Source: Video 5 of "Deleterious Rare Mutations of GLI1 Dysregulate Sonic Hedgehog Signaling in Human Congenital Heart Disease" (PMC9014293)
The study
The authors sequenced GLI1-3 in children with congenital heart disease and in controls, then tested GLI1 variants in cultured cells and by injecting human GLI1 plasmids into zebrafish embryos at the 1-2 cell stage.

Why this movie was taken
It is one of five movies (S1-S5) of heart blood flow and beat rate in zebrafish embryos overexpressing wild-type human GLI1 (about 2-3 nl of plasmid at 40 ng/µl). The red signal fits the Cmlc2-mCherry strain used in the paper, in which mCherry marks heart muscle; the movie legend itself does not name the strain. Related still images were taken 72 h after injection on an Olympus IX83 inverted fluorescence microscope, probably the set-up used here. Single panel, one embryo, no clock; frame interval and playback speed are not stated. The printed scale bar reads 100 pixels (label in Chinese), so no physical scale is known.

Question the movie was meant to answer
What do the shape and beating of the heart look like in an embryo given wild-type human GLI1?

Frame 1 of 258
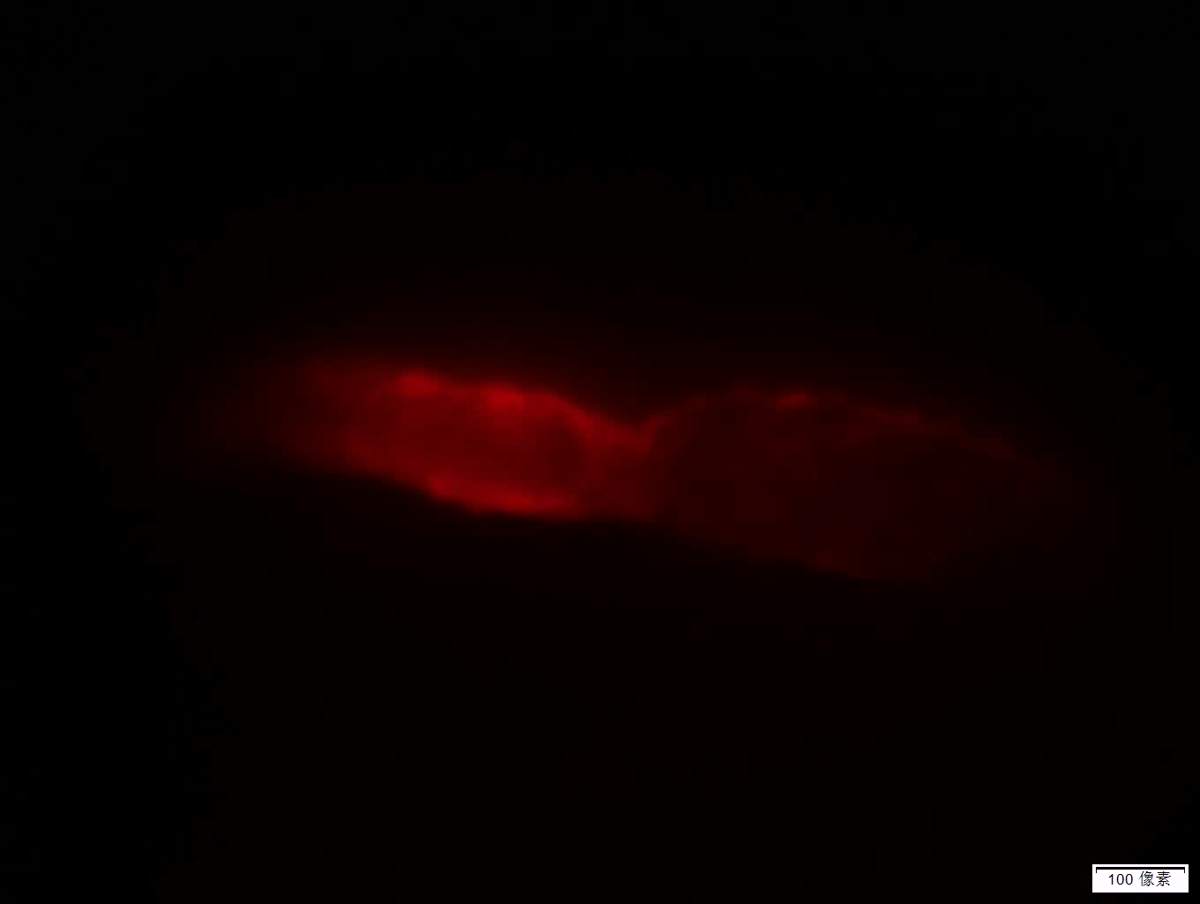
The heart muscle of a zebrafish embryo outlines two chambers joined at a narrow waist, most likely the atrioventricular canal. The signal fits mCherry driven by the cmlc2 (myl7) promoter, which is active in cardiomyocytes of both chambers, so blood and endocardium are dark. The brighter, narrower, thicker-edged chamber is probably the ventricle, and the broad, faint, thin-walled one the atrium, though focus depth could add to the difference in brightness.

In zebrafish larvae generally, pacemaker cells at the venous inflow start each beat. Excitation crosses the atrium, slows at the canal so the ventricle can fill, then triggers ventricular contraction toward the outflow tract. By about three days, looping normally sets the chambers side by side.

GLI1 is a transcriptional activator of Hedgehog signalling, a pathway that helps specify cardiac progenitors and supports heart growth. The experiment asks whether extra wild-type human GLI1 leaves heart form and rhythm intact.

Here the atrium looks wide and probably blood-filled, while the ventricle still encloses a dimmer lumen, so neither is obviously emptied. The chambers lie almost end to end, which could mean incomplete looping or simply the viewing angle. One frame cannot fix the beat phase.

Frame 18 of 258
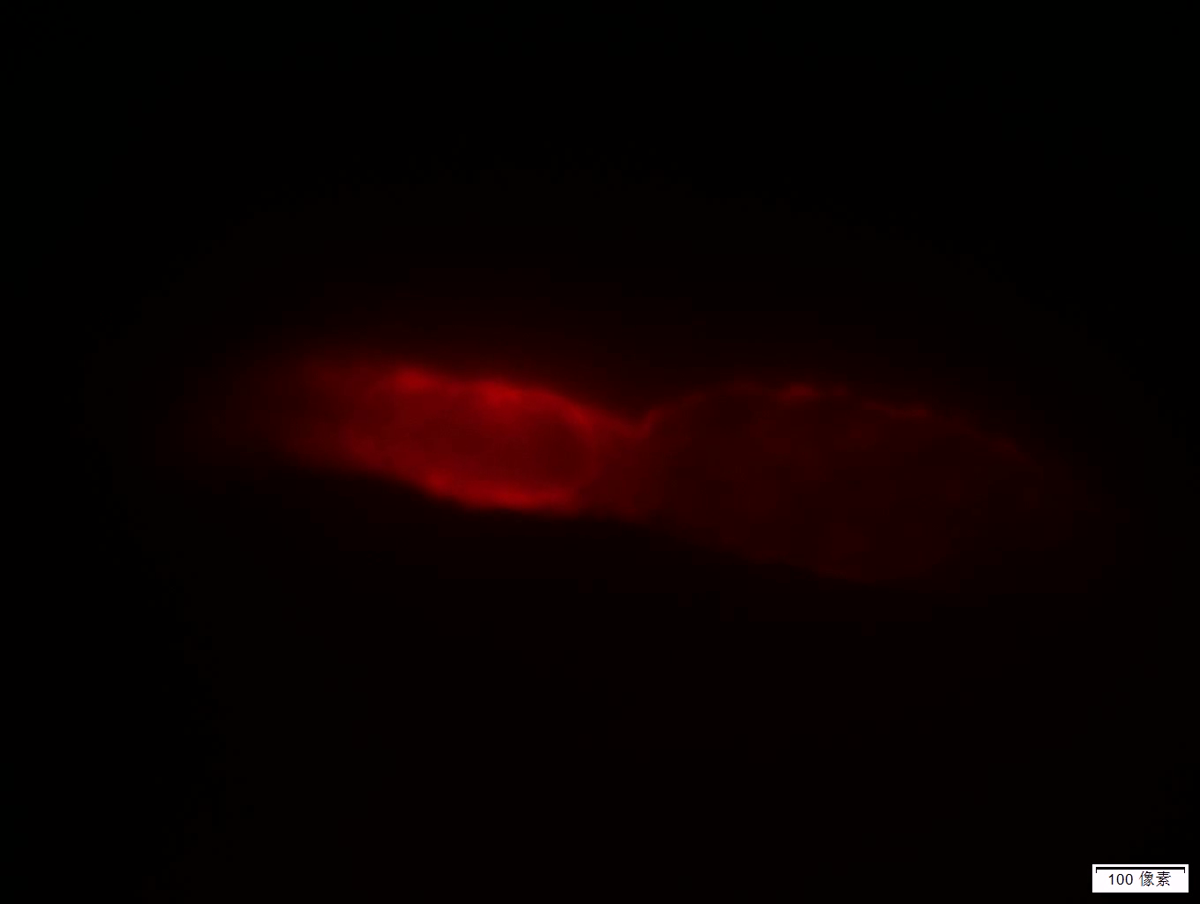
The ventricle makes one brief, shallow movement and then rests, which fits a weak beat followed by a longer relaxed phase. By frame 4 its canal end has drawn back from the atrium and its lower wall is slightly puckered. By frame 7 the chamber has shifted upward, and from frame 9 to 18 it is nearly still, its lumen closed off by a smooth, rounded wall.

Cardiomyocyte shortening would probably pull the canal end toward the outflow, and relaxation would let it return. The lumen stays open throughout, so if this is systole, little blood was ejected in the frames seen. The atrium barely changes shape and remains wide, giving no clear atrial contraction. Its sharp border beside a bright canal at the start has softened, perhaps as the canal muscle relaxed or moved out of focus.

A passive tug is also possible, and a fast stroke could fall between sampled frames, so neither rhythm nor any effect of GLI1 can be judged yet.

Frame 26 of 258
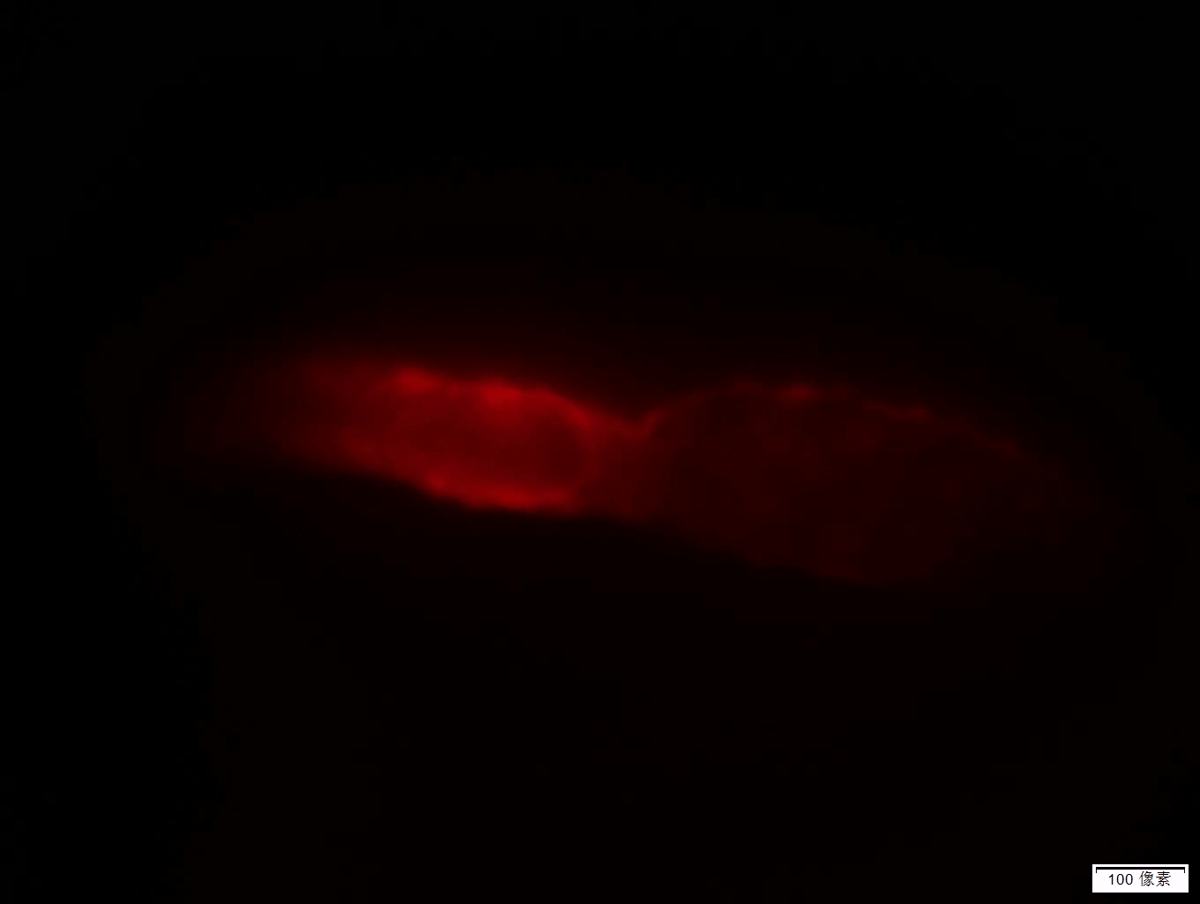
The heart stays at rest: neither chamber contracts in these frames, so the quiet phase that began around frame 9 now runs to frame 26. The ventricle keeps its open lumen and rounded canal end, the notch at the canal holds its shape, and the atrium remains wide. The slight fading of the atrial wall is not accompanied by inward movement, so it is no sign of a beat.

Cardiomyocytes at rest have generally cleared calcium from their cytoplasm and await the next impulse from the inflow pacemaker. A long diastole is the simplest reading here, but a delayed or blocked impulse would look the same, and mCherry reports muscle position, not excitation.

At about three days, zebrafish hearts usually beat two to three times a second. Whether this pause is abnormally long depends on the unknown frame interval, and anaesthesia or cooling could lengthen it as well as GLI1.

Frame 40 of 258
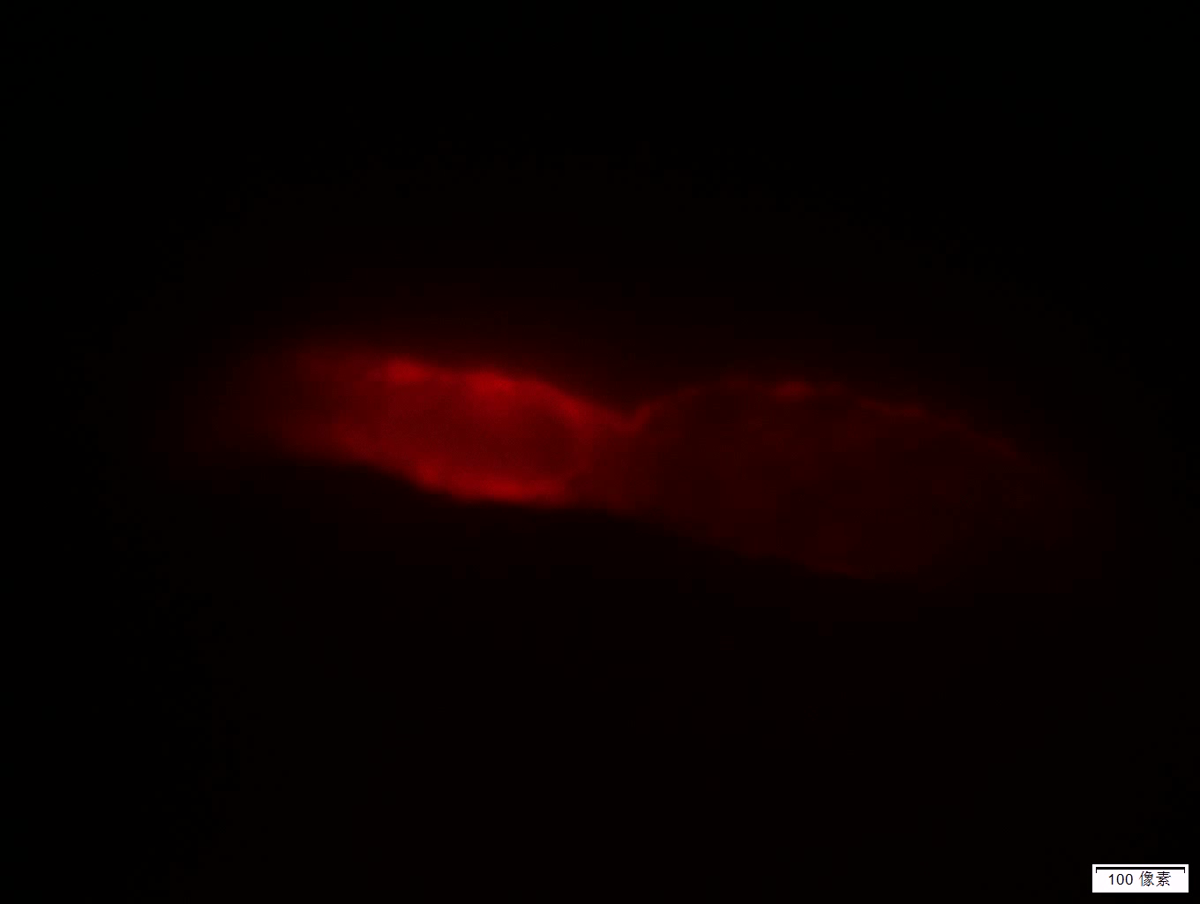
The heart beats again, and in the normal order. After resting to about frame 32, the atrium contracts clearly at frame 34: its upper wall moves inward and sharpens while the lower wall stays put, narrowing the chamber by about a tenth, and the canal is drawn toward the atrium. The wall is already easing back by 36, and by frame 38 the ventricle has shortened, its canal end pulled toward the outflow and its lower wall puckered. By frame 40 it has lengthened again into a smooth oval, still slightly displaced.

The bright canal and sharp atrial border of frame 35 match the start of the movie, so that look was probably late atrial contraction and not just a focus effect, and a passive tug becomes less likely. Excitation probably still crosses the canal with a short delay, one ventricular beat per atrial beat.

The two ventricular contractions lie about 34 frames apart, mostly spent at rest. A dimmer lumen remains visible at frame 38, the point of greatest shortening, so ejection looks modest. Without a frame interval, this is no heart rate.

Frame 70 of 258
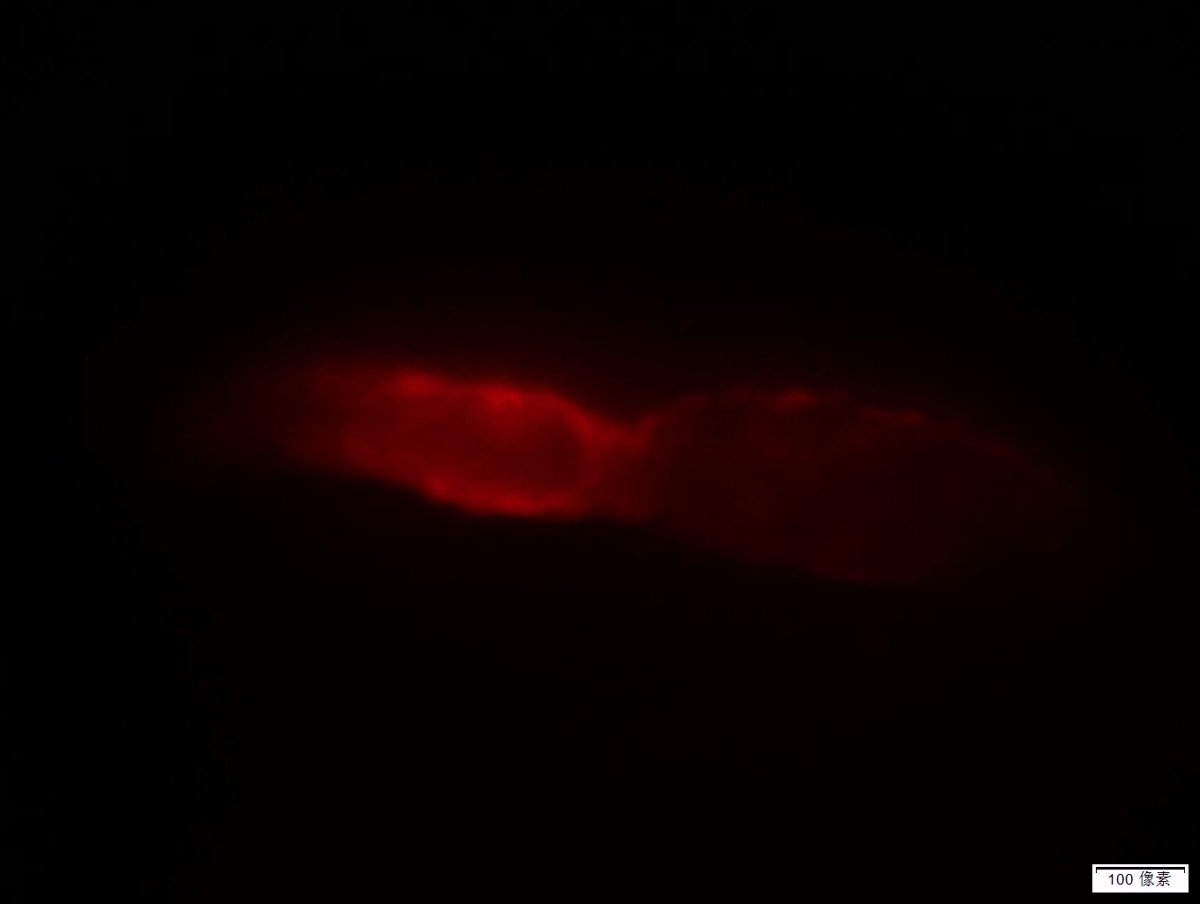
The heart completes another long rest and then seems to start a third beat on schedule. Between frames 40 and 45 the ventricle settles back from its displaced position, which fits the end of relaxation and recoil. From then to frame 65 both chambers hold their shape, with the ventricular lumen open and the atrium wide.

At frame 70 the canal brightens, its notch broadens, and the atrial border sharpens beside it. The same look preceded ventricular shortening at frames 1 and 35, so atrial muscle is probably contracting again, drawing canal muscle toward the atrium. The ventricle has not yet shortened, consistent with the usual conduction delay.

These three atrial phases lie about 34 to 35 frames apart, which suggests a steady pacemaker and makes a blocked impulse a less likely explanation for the rests. A very brief extra twitch could still fall between sampled frames. Regularity says nothing about rate without the frame interval, nor about GLI1 without a control.

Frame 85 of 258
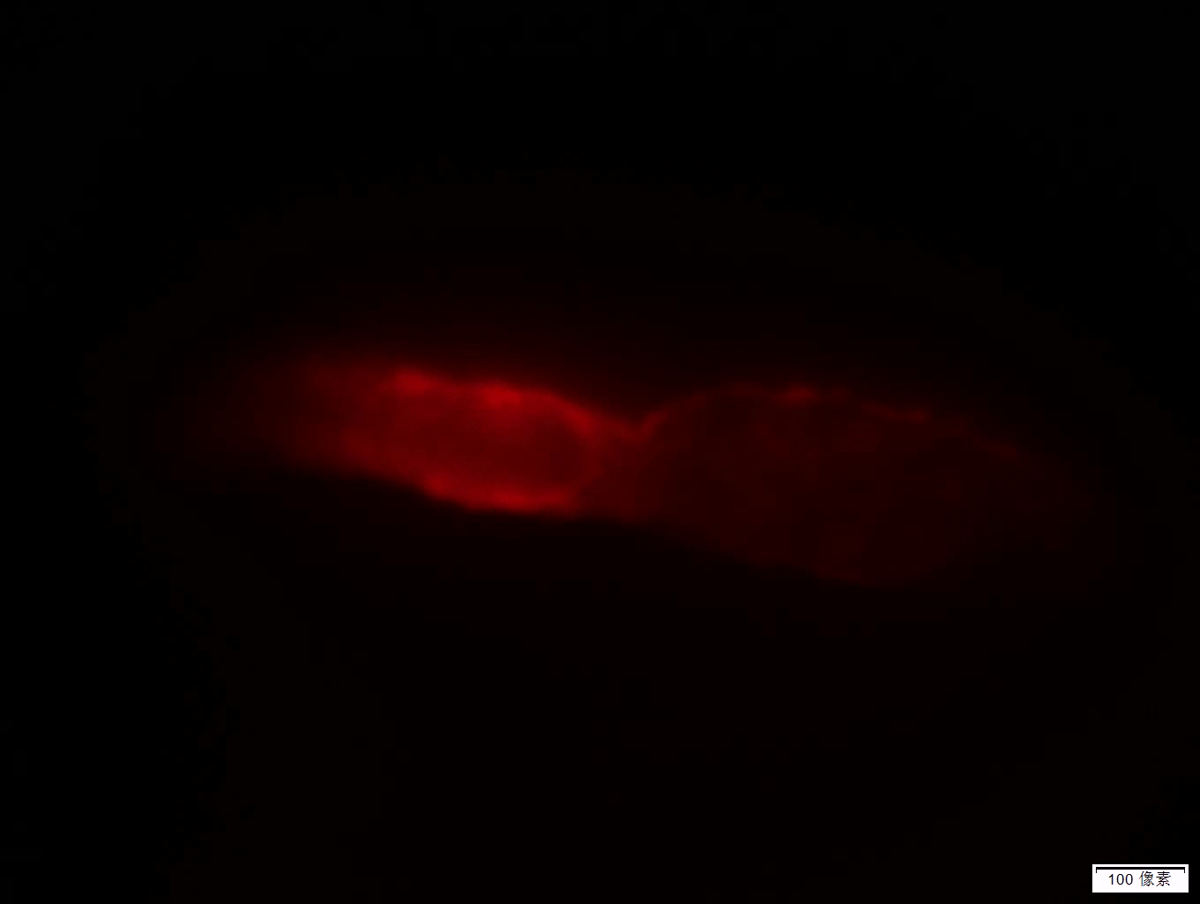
The ventricle now completes the third beat: the atrial phase at frame 70 is followed by ventricular shortening, so the impulse probably crossed the canal again. The canal end starts to draw back at frame 73, and the chamber is shortest at about 74 to 76, with its lower wall puckered. It is rounding out again at 77, is almost back in place by 80, and stays quiet through 85.

The contraction is weak for its apparent motion. Most of the stroke is the whole ventricle sliding toward the outflow. Between the outflow-side wall and the canal end it shortens by only about 5 percent, while its middle becomes about 6 percent wider, so its projected outline hardly shrinks. The interior brightens from frame 73, probably because the near and far walls thicken or move closer, so some ejection may be hidden in depth.

The canal notch travels with the ventricle, so shortening muscle tows the junction. In vertebrate hearts generally, such movement stretches the atrium and helps it refill; here the atrium stays wide.

Shortening near frames 4, 38 and 74 remains roughly regular. Motion fills about eleven frames of the cycle, and rest the remainder.

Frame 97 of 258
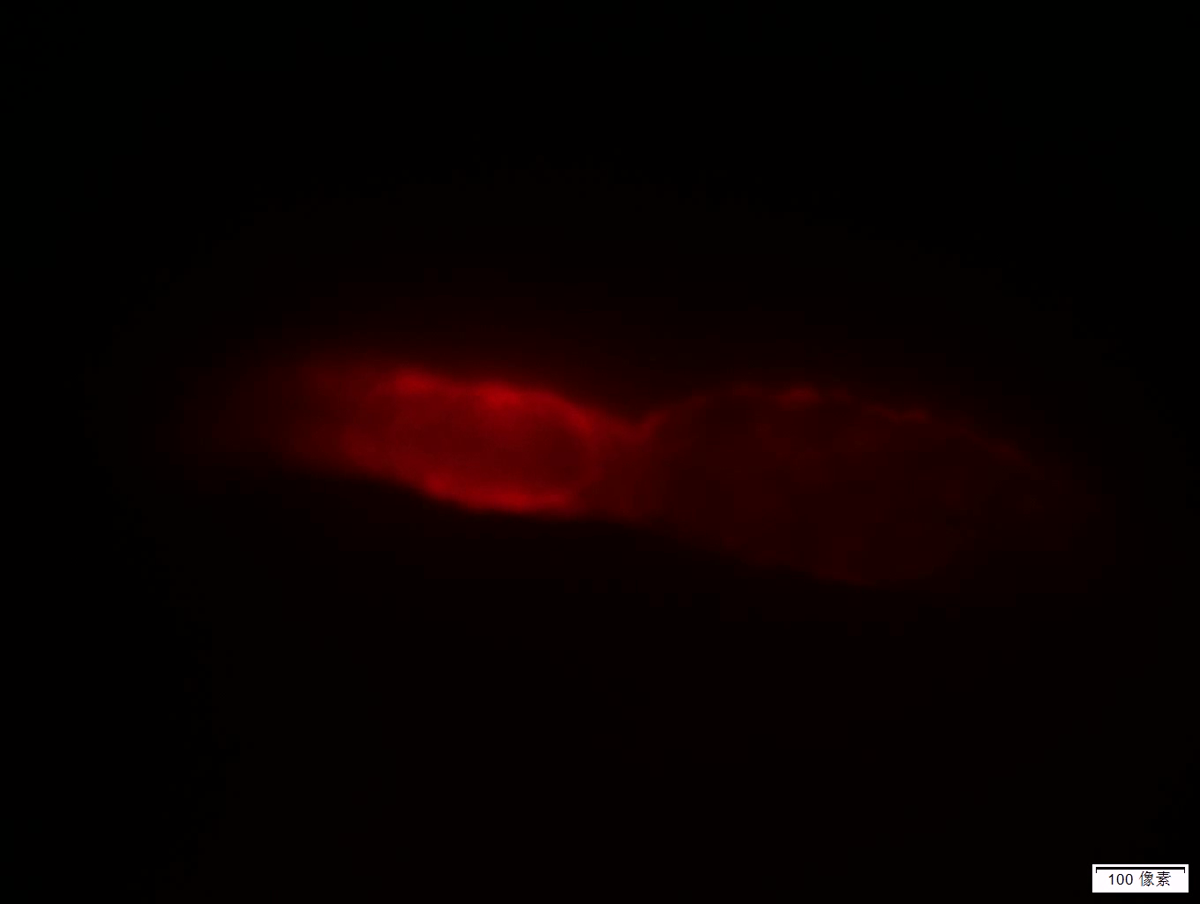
The heart stays in diastole: neither chamber contracts between frames 85 and 97. The ventricle keeps its length, open lumen and rounded canal end, the canal notch holds still, and the atrium stays wide. With every second frame seen here, a twitch like the earlier ones, which lasted several frames, would be hard to miss, so an extra beat in this part of the rest is unlikely.

The ventricle also shows no steady widening, so any passive filling has probably finished or is too small to see in outline. In zebrafish embryos generally, much of ventricular filling comes from atrial contraction, which fits a ventricle that holds its size while the atrium is quiet. The muscle is probably relaxed and excitable, waiting for the next pacemaker impulse. If the earlier spacing holds, the atrium should contract again at about frame 105; a missed beat there would point to a pacemaker or conduction fault.

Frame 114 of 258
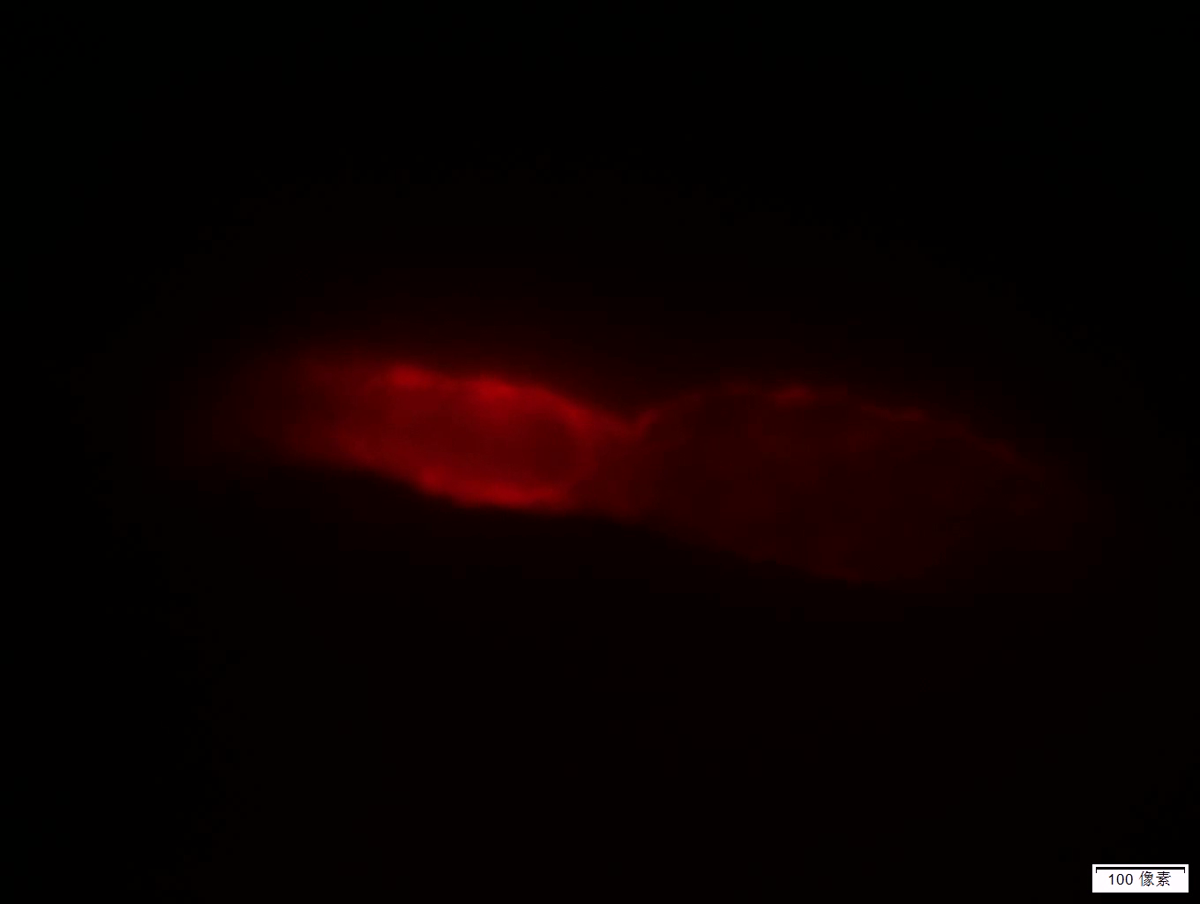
The heart makes its fourth beat about when expected, again atrium first. After rest to frame 104 the canal begins to shift at 105. The upper atrial wall then moves inward at 106 and furthest at 107, sharpening as it goes while the lower wall stays nearly still, so the atrium narrows by about a tenth. The canal brightens and is drawn toward the atrium. The ventricle moves with it but has not shortened, so the atrial muscle is contracting actively and is not being towed.

At 108 the atrial wall is springing back and the ventricle is slightly elongated. At 109 it is shortest, its canal end pulled toward the outflow, its interior brighter and its lower wall uneven. By frame 111 it has begun to relengthen but is still displaced, with the junction towed along, and by 114 it is nearly home.

The impulse probably crossed the canal with a delay of two or three frames, as before. The inflow pacemaker has therefore not missed a beat, and conduction still looks one to one. The cardiomyocytes shorten and recover within a few frames, after a rest several times longer. With no frame interval or control, this still gives no heart rate or GLI1 effect.

